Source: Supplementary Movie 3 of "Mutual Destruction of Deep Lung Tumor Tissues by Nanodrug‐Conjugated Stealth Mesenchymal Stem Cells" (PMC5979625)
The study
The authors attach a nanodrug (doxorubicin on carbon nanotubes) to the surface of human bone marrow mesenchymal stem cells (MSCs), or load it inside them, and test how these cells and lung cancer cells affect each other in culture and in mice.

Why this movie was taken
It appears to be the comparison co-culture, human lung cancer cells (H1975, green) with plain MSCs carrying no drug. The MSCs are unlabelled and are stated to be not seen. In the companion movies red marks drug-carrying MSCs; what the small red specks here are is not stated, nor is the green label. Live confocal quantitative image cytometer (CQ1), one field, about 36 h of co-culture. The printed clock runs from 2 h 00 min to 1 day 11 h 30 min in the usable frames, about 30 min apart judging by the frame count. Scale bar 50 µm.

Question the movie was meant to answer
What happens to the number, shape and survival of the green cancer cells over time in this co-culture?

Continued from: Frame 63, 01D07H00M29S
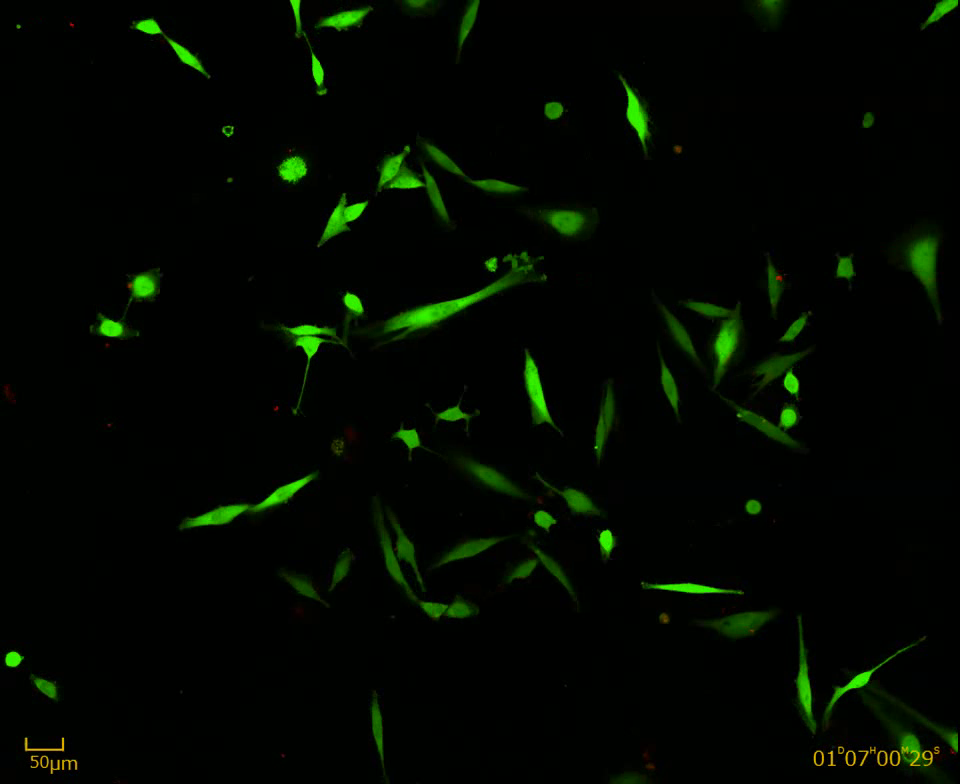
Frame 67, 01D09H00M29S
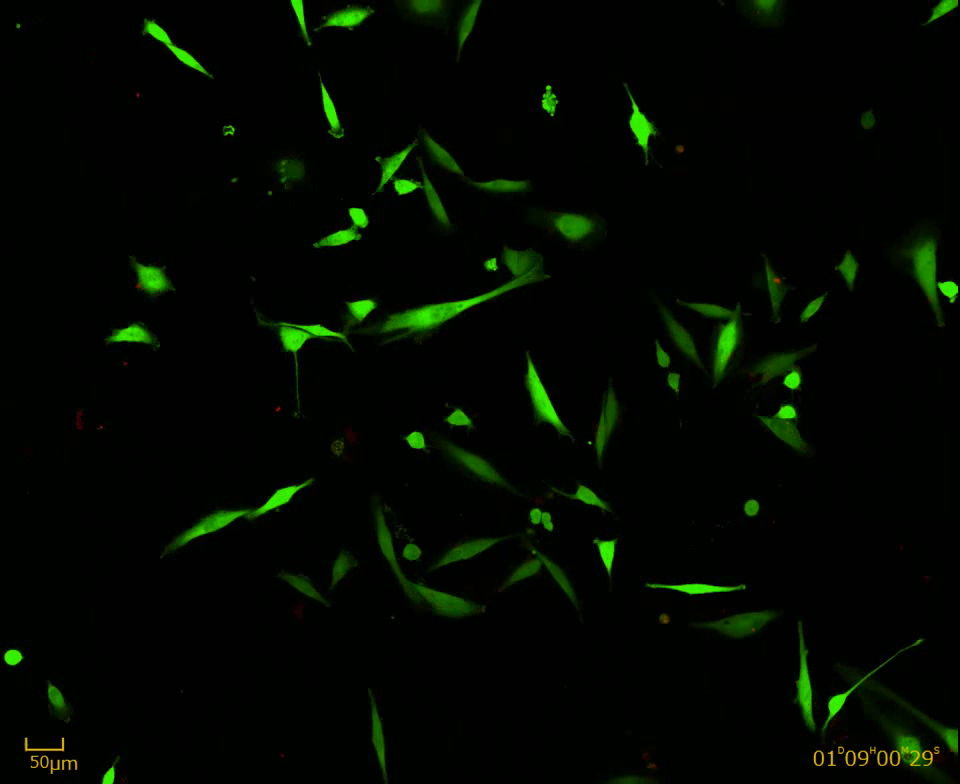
The cancer cells again offset deaths with births. The giant cell's fate is now settled: its knobbly surface resolves into rounded blebs by 32 h, then it loses about three quarters of its fluorescence between 32 and 33 h, leaving a pale body. This fits apoptosis ending in membrane rupture, perhaps after a mitosis its doubled contents could not complete. In drug-arrested cells, death and slippage compete in just this state [PMC3006339], but no marker shows the stage here. The rounded cell near the top breaks into a bead-like cluster around 32.5 h without clear daughters, so death is likelier than mitosis.

Three divisions go the other way. The burst cell beneath the arc gathers into two rounded bodies at 31.5 h, which spread by 32.5 h as thin sheets with a clear boundary between them: probably two daughters, after about five hours round. A spindle left of the right-hand group rounds by 32 h and is two cells by 33 h; it is one of the two sisters born at 2 h, so its cycle took about 31 hours. A round cell in the central group becomes two bodies at 33 h.

A spindle at the lower centre rounds at 31.5 h among beaded fibres. The daughters from the earlier beaded fibres lose their connecting strand by 32.5 h and spread independently.

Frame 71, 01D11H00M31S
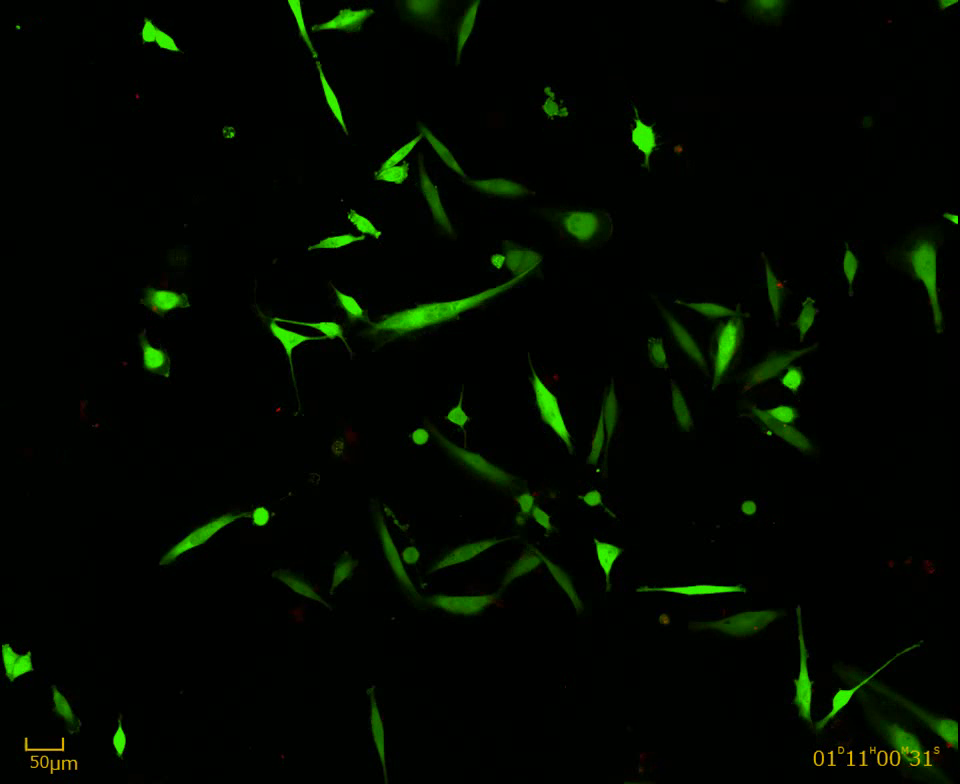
The cancer cells are still dividing at 35 hours while scattered deaths continue, so the population stays at seventy or slightly above. The round lower-left cell, round since about 30 h, splits by 33.5 h, and its daughters are already angular and attached by 34 h. In the lower central group, the paired bodies separate and spread into small angular cells. In the right-hand group, one recent daughter becomes a spindle while its sister spreads more slowly.

Other cells remain stuck in a rounded state. The one below the right-hand group has been an unchanged smooth ball for about eight hours, the one at the lower centre for more than three, and a tailed cell left of the central group has now drawn into a ball too. At left, one of two touching spindles becomes a ball at 33.5 h and stays unsplit. Delayed mitosis or stress would each fit. The upper-right cell that rounded at 31 h fades by 35 h without dividing, probably dying. The giant cell's remnant fades almost completely, and the bead-like cell near the top stays fragmented.

Overall, the cancer cells increased from the low fifties, mostly before 16 h, then rose little, without widespread death. Most remain spread and intact, but without cancer cells cultured alone, neither the growth nor the slowing can be attributed to MSCs.

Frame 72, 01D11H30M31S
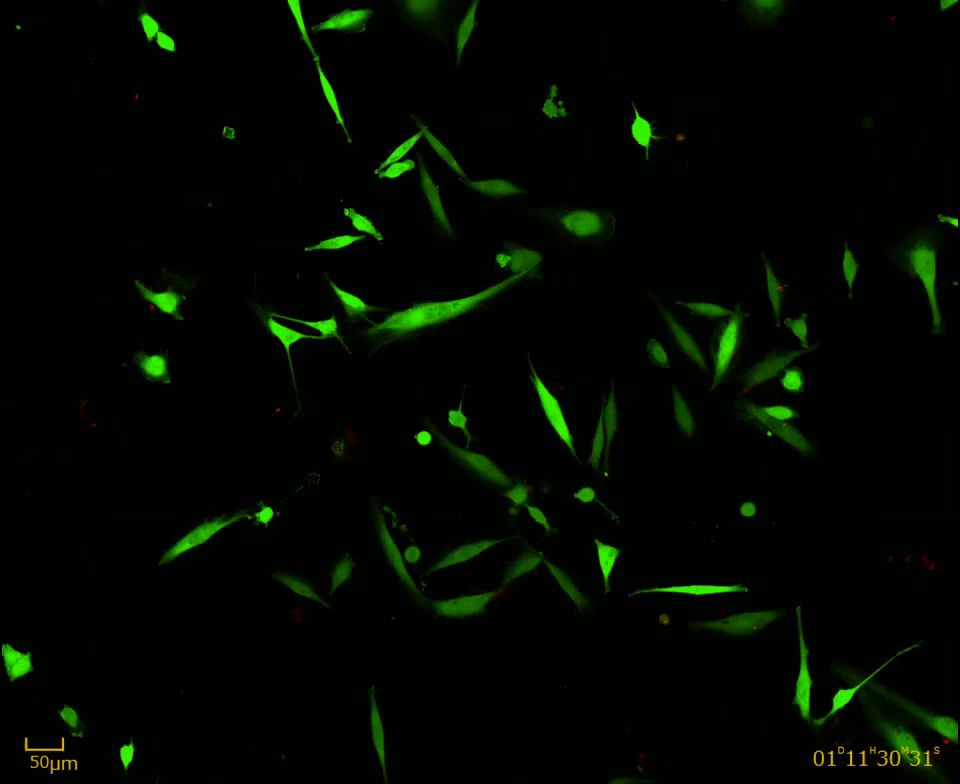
The cancer cells end the recording still adhering, contracting and moving, with no new completed division or clear death in this half hour, so the population stays in the low seventies. The small tailed cell right of the lower central group finishes drawing up into a ball, leaving a beaded retraction fibre at its former attachment. This may be mitotic entry, but other cells here have rounded and simply respread.

The ball touching the left-hand spindle loses its smooth outline and puts out short knobs and points without splitting. After about two hours round, it could be respreading or starting to bleb, and the movie ends before its fate is clear. Three smooth balls, at the lower centre, left of the central group and below the right-hand group, also end unsplit, the last after about eight hours. One cell at far left extends several pointed processes, showing active protrusion, while one beneath the arc's left end pulls in its ruffled edge.

The dim sheets beneath the arc, probably two touching daughters, keep their fluorescence although the boundary between them is no longer clear, so their membranes are probably intact, while the shrunken neighbour stays granular. MSC influence remains unresolved.

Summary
H1975 cancer cells survive in culture by adhering, crawling and dividing. They loosen their adhesions to divide, then rebuild them as daughters. In the low to mid fifties at 2 h, many are compact or only beginning to polarise, and by 5.5 h many have flattened and begun to move. Division is under way from the start: one cell splits within the first hour and about three more by about 2 h. A larger wave, about thirteen divisions between 8 and 14.5 h, outpaces death and brings the population close to seventy by 16 h. Time spent round before division varies from about an hour to four or five, and respreading takes up to three.

After 16 h divisions thin out, about eleven in 19 hours with none seen between roughly 20 and 27 h, and are partly offset by scattered deaths, so the number ends in the low seventies. Most cells become long spindles by 23.5 h and remain so. About nine cells over the recording contract, break into lobes or lose their fluorescence, some abruptly, which suggests apoptosis followed by membrane rupture. The unlabelled stem cells presumably share the dish, but no contact with them or effect of them can be seen.

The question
The cancer cells increase by roughly a third, from the low fifties to the low seventies, mostly before 16 h. Their shape shifts from compact or short-tailed to elongated spindles, and most remain intact, with scattered apoptosis-like deaths rather than none. The frames at 2, 12.5, 23.5, 31 and 35.5 h show this course.

The movie answers the descriptive question clearly for shape and overall survival, but only partly for number: counts are approximate, cells cross the field edge, and no death marker was used. It does not show what the MSCs contribute, because they are unseen and cancer cells cultured alone are not shown. The drug-free identity is itself inferred.

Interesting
1. Rounding did not predict fate. One central cell stayed mostly round until after 23.5 h, then became a spindle; several divided after three to five hours round; others fragmented or faded; and one was still an unchanged ball after about eight hours. Even violent blebbing ended in two daughters at least once, probably twice. This could reflect weak adhesion, mitotic delay or stress. I am confident of the varied outcomes, less so of the causes. A histone reporter with a live caspase dye would separate them.

2. Growth slowed while much of the visible field was empty. One sister born at 2 h divided again at 33 h, a cycle of about 31 hours, so cells born in the 8–14.5 h wave may simply not have been due to divide again before the end. MSC signals are another possibility: placental MSCs arrest liver cancer cells in G0/G1 in other work [PMC9763848]. Unseen MSCs occupying the space is a third. Confidence is moderate, from one field and one followed cycle. Cell-cycle reporters, labelled MSCs and cancer cells alone would test this.

3. A failed division seems to have made a giant cell. A large ball became a pair by 2 h, the bridge between them thinned to a few micrometres, then widened to about 27 µm until they were one cell by 16 h. That cell reached about 360–400 µm, rounded at 27 h, stayed unsplit for five hours, blebbed and lost most of its fluorescence by 33 h. Cytokinesis regression followed by death in or after a second mitosis is the simplest reading; death is likely, while the binucleate state and the cell's identity (cancer cell or labelled MSC) are not shown. A nuclear label and MSC markers would decide.

